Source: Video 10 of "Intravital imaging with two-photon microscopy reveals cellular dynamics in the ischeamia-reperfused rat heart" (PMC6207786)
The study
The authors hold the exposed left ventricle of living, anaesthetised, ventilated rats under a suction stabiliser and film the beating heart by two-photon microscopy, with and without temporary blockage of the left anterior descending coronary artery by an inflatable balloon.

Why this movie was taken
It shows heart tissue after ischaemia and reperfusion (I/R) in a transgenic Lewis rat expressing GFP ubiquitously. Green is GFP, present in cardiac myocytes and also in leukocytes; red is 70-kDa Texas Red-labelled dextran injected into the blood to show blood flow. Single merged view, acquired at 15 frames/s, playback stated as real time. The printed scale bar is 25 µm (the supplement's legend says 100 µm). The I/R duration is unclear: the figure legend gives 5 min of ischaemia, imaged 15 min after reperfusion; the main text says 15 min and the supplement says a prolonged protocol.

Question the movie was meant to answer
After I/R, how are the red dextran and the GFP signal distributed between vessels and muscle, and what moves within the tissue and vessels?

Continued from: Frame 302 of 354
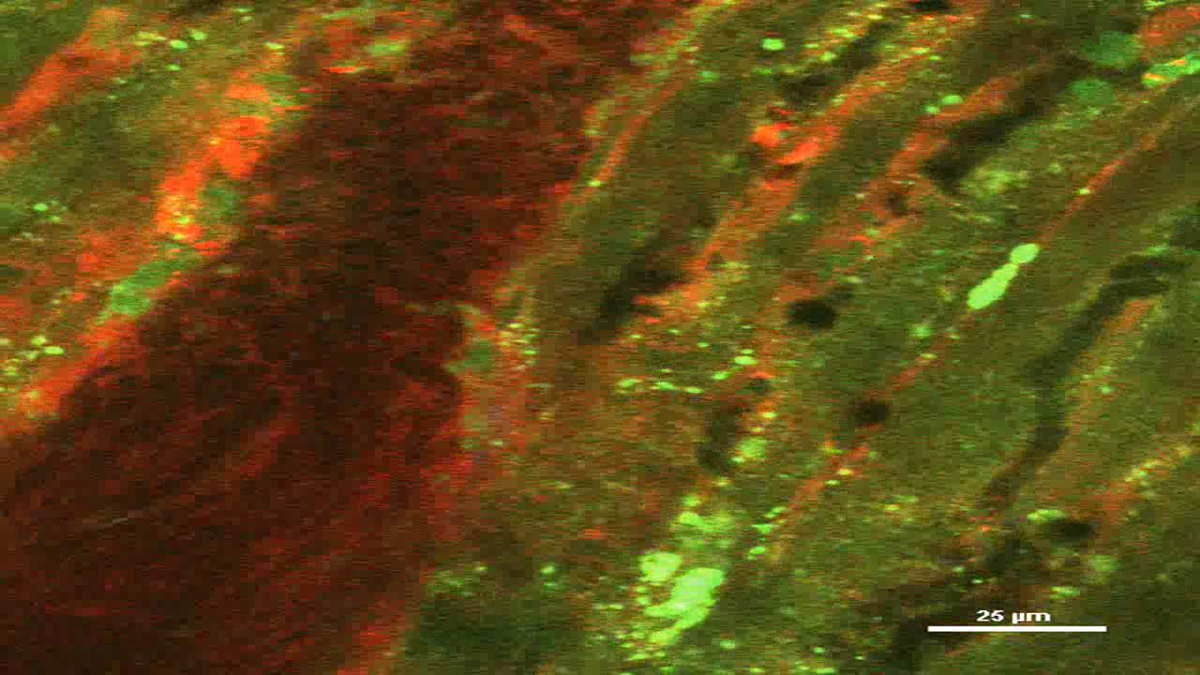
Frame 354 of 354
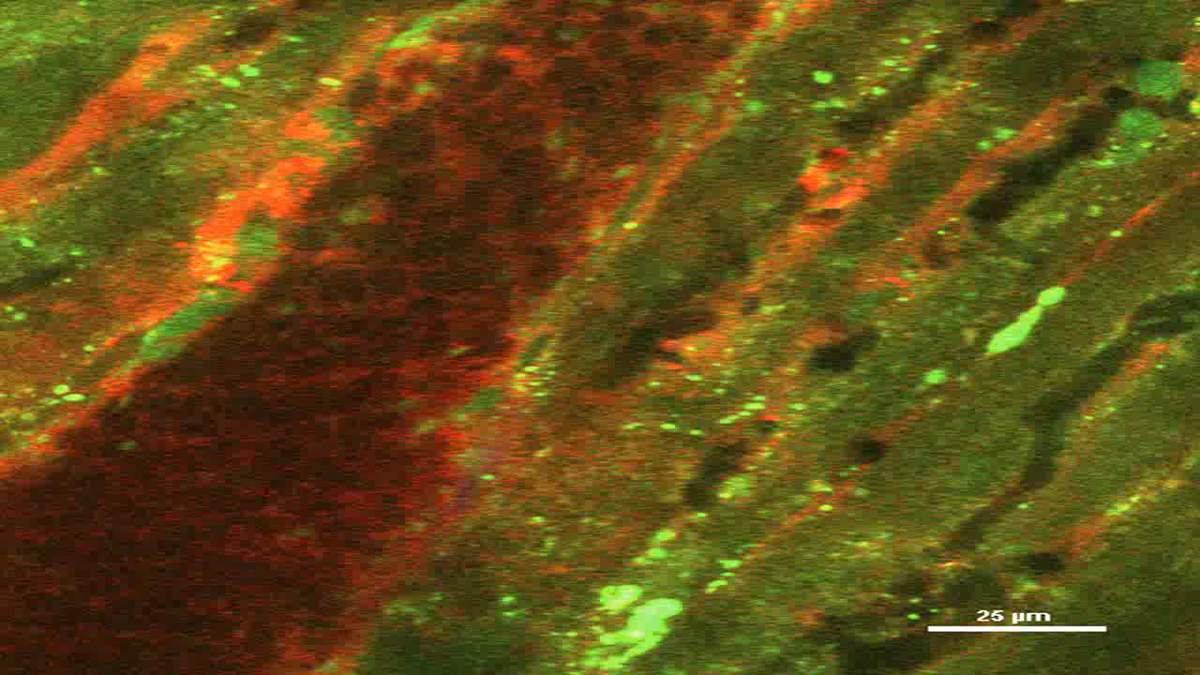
The reperfused venule carries a leukocyte that can be followed for almost a second. A rounded GFP-positive body about 8 by 6 µm travels roughly 70 µm toward the wider end in 0.9 s of playback, about 80 µm/s on average. It almost pauses before a contraction, at about 25 µm/s, and moves faster once the heart has beaten, at about 125 µm/s. Such stop-and-go movement fits a free cell carried by pulsatile drainage, not a steadily rolling one. A second body near the wall slows from about 80 to 15 µm/s before the next beat. Blood streaks with all four beats. The larger GFP-positive patch beside the upper wall reappears at the same place, so it is wall tissue entering focus.

The oval border body has now stayed about 14.5 s, and the two-lobed body about 19 s. The latter looks more tapered in this plane, which does not by itself indicate crawling.

Over the whole movie, dextran marks moving venular plasma and steady perivascular and interstitial bands, without net spread, while many channels between GFP-positive myocytes stay dark. This fits earlier leakage and patchy capillary no-reflow beside a draining vein, but without a pre-ischaemic view neither can be firmly attributed to the injury. The dark channels are about 7 µm wide, rather broad for capillaries, so clefts remain possible.

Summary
The heart muscle returns its blood through capillaries between parallel GFP-positive myocytes into venules or small veins, one of which crosses this field. Over 23.6 s of playback this vessel stays perfused, and its flow is driven by the heartbeat. A sharp muscle twitch recurs about every 0.79 s, and in all 30 beats the blood stretches into streaks as the muscle twitches. Contraction squeezing blood out of the wall explains this; in other work coronary venous outflow is likewise high in systole (PMC11554812). Between surges the red cells slow to mottling, nearly stop, and in several beats slip back 2-6 µm. A slower sway of about 1.4 s, probably ventilation, moves the tissue but does not time the surges.

GFP-positive bodies, probably leukocytes, pass through from about 0.4 s onward. The clearest travels about 70 µm in 0.9 s (frames 319-332), and bright particles run at about 85-170 µm/s, all with net movement toward the vessel's wider end, consistent with drainage. Only 171 distinct images fill the movie. If they were acquired at the stated 15 per second, playback is about half speed, the beat is nearer 0.38 s and speeds are about double. Sizes allow for an apparent sideways stretch of the display.

Dextran bands along the vein and between myocytes show no net spread, and many dark channels never visibly fill. The tissue thus looks steady, with any leakage or capillary blockage probably established before filming.

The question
The movie answers this partly. Dextran marks moving plasma in the vein and lies in stationary bands beside it and between myocytes (frames 1, 68, 252, 354). These bands may be leaked dextran, perfused capillaries or both. GFP fills the myocytes and also marks stationary wall bodies and probable leukocytes. Blood moves clearly, and luminal bodies (frames 7, 124, 250-254, 319-332) show leukocyte transport. Steady rolling, crawling and migration into tissue are not shown, and true adhesion is unproven. Dark channels are consistent with no-reflow, but at about 7 µm they are broad for capillaries and could be clefts. Without pre-ischaemic or sham views, and with the I/R duration unclear, none of this can be firmly attributed to injury.

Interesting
1. Two rounded GFP-positive bodies, each about 7-9 µm across, lie near the end of a dark channel in frames 1, 9, 68, 252 and 354. They may be leukocytes blocking a capillary, or resident cells or nuclei. Confidence in plugging is low: in reperfused mouse hearts, unfilled capillaries matched platelet microthrombi rather than adherent neutrophils, and sham hearts also held adherent neutrophils (PMC6803816). Label platelets, neutrophils and endothelium, take z-stacks, and test whether removing either cell type restores flow.

2. The elongated wall bodies and oval border body look similar in the first and last frames, so they probably held position throughout. GFP often enters nuclei, so some could be endothelial or mural-cell nuclei rather than adherent leukocytes. I am moderately confident that they are not rolling, but unsure of their identity. Use nuclear, CD45 and endothelial labels, and image for several minutes.

3. Venous blood surges as the muscle contracts and sometimes runs briefly backward before the next beat. Confidence in the link to the twitch is high, but whether backflow is normal for this vein, or reflects injury, the stabiliser or a slow heart, is unknown. Record ECG and airway pressure with fast line scans, in sham hearts too, and pause ventilation briefly.

